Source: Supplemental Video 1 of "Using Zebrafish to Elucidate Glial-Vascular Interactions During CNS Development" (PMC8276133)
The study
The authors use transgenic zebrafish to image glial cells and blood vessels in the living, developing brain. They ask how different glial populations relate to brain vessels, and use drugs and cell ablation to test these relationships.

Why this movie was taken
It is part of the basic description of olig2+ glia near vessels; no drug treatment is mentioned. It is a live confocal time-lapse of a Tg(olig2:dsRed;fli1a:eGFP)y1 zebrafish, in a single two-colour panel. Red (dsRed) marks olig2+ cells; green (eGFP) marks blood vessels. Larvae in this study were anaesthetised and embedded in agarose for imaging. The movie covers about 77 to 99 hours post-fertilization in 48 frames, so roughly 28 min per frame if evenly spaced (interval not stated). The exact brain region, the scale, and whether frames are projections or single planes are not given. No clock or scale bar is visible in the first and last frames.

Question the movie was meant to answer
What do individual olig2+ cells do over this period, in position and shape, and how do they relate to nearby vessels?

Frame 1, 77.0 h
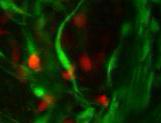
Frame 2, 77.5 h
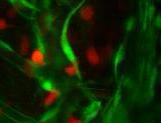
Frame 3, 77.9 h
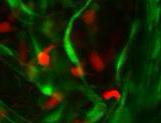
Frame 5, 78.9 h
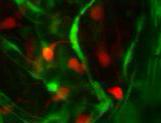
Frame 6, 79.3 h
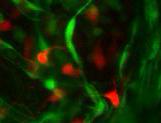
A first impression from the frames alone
The strongly labelled cell may be held between two endothelial attachments and settle near the central vessel only after its rear lets go. Seen: at 77-80 h the soma sits at the tip of a fli1a+ strand. From about 82.6 to 89.2 h mixed-marker signal recurs on the rear or lower edge while the front keeps a process at the central vessel. At 89.2 h the cell is stretched, and its pointed rear tip shows mixed signal beside a dim fli1a+ strand. At 89.6 h the rear has shortened, the mixed tip is gone and the soma is compact near the central vessel. Later advances hold, whereas earlier ones were partly reversed. Inference: a tug-of-war between rear and front adhesions would explain the repeated failed approaches better than a front contact alone. The notes treat only the front as a possible anchor.

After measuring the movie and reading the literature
Rear let-go not shown; wobble blurs contact
In one glial cell the rear seems to snap free from a small vessel, but in every large step checked the cell and that vessel slid in opposite directions with the rest of the field, so contact or its loss cannot be read from this flat movie, although a small real forward step may remain.

This concerns one cell and one proposed event. The decisive test, soma and strand at the same depth, cannot be run: there are no z data and no second movie.

The first reader proposed that an olig2+ glial cell is pulled between two vessels and settles by the central one only after its rear lets go at 89.6 h. Much of the description is right. A fli1a+ strand lies beside the soma early on. Yellow pixels recur on the rear edge through most of frames 5-27. Between frames 27 and 28 the cell shortens from 16.9 to 12.8 px, its rear moves 7.8 px forward and the yellow goes.

The single release does not hold. The rear had already separated at frames 23 and 26 and overlapped again one frame later; some yellow is back at frame 30. The compact shape reverses within two frames. Backward steps are more frequent afterwards (10 of 20) than before (8 of 27), and the cell drifts back slightly at the end.

Much of the opening and closing is wobble. In all 15 large soma steps three landmarks moved the opposite way, and the strand opposed the soma in 7 of 7 testable steps. A wobble signal from landmarks other than the soma and strand predicts their gap (r=-0.75). The landmarks slide along one line in a pattern no flat warp explains. Depth parallax is the simplest reading, but it is inferred. If right, yellow marks overlap in projection rather than contact. With wobble removed, the gap widens as a ramp better than as a step, and an injected step was recovered in 499 of 500 runs.

Some results go against me. Wobble explains only about 2.4 of the 7.8 px rear step at frame 28. The remaining 5.4 px is the largest corrected step of the movie, though about 2.5 px is lost by frame 30. Only one of five landmarks jumped comparably in that frame. The count of yellow pixels does not follow the wobble. A real, modest rear movement is therefore likely enough to leave open, but ordinary retraction during migration would give it without any tether.

The paper's legend says cells extend processes to vessels, and its contact example relies on depth views. No rear release appears in the passages read. Rear detachment before soma movement is known in migrating neurons, and OPC detachment from vessels in mouse. A two-vessel tug-of-war is plausible but not supported here.

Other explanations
1. True rear tether released at 89.6 h (about 10%). For: stretched cell on the strand at frame 27, shorter at 28; largest corrected rear step of the movie falls there (5.4 px). Against: earlier separations at frames 23 and 26 and overlap again at 30; about 2.5 px is lost by frame 30; the strand moves opposite to the cell in 7 of 7 steps rather than being dragged; ramp plus step is not favoured over ramp alone (32.6 versus 31.3).

2. Ordinary trailing-edge retraction during migration, without a special tether to the strand (about 20%). For: the front also advances 3.7 px at 27->28 and the cell shortens; a residual step remains. It explains the residual without needing contact. Against: length is back to 16.2 px at frame 30.

3. Bleed-through or cell-intrinsic eGFP. Disfavoured: rear green continues into the strand outside the soma, and mixed pixels track strand brightness (r=0.76).

4. Fading alone. Insufficient: mixed signal vanishes at frame 23 and returns at 24. It contributes late.

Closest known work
Nearest for the mechanism: PMC3062553 (opened at passages). Migrating neurons need rear detachment for soma translocation; dynamin block leaves trailing tails and rear adhesions. Same idea; differs in cell type and in having no vessels. PMC7490296 (opened at passages): review stating the same principle.
Nearest for the setting: PMC8276133 (opened), the same movie, process extension to vessels and co-option.
PMC10069068 (opened at passages): summarises Tsai et al. 2016 (not opened), Wnt-Cxcr4 dependent OPC attachment and detachment in mouse. PMC9221698 (opened at passages): review, OPCs migrating along vessels and failing to detach in lesions.
PMC3648797 (opened at passages): cultured OPCs swell at the soma front before accelerating; no vessels. PMC4181976 (opened at passages): zebrafish OPC processes retract on contact with motor exit point glia.
Left as new if it were true: a two-vessel tug-of-war in a single olig2+ cell. This movie does not establish it.

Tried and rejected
- Raw lateral shift as predictor of rear position: r=0.13, p=0.38, so plain registration error is not the answer.
- In-plane affine warp: R2 0.16 and 0.28.
- Ridge-peak strand tracker: too noisy; replaced by soma-masked template matching (NCC 0.85-0.97, frames 17-35). Frame 36 (NCC 0.56) is excluded from the figures given here; my first draft's gap r=-0.80 included it and is now -0.75.
- Green level in the soma's rear quarter: no relation to rear position (r=-0.08) or length (r=0.08).
- Mixed-pixel count against the wobble: r=0.05. Length against it: r=0.34, p=0.19. Neither is explained by wobble.
- The claim that wobble explains most of the 27->28 rear step: rejected by my own out-of-sample test (5.4 of 7.8 px remains).
- Limits: few landmarks, short series, weak circular-shift power (minimum p about 0.03).

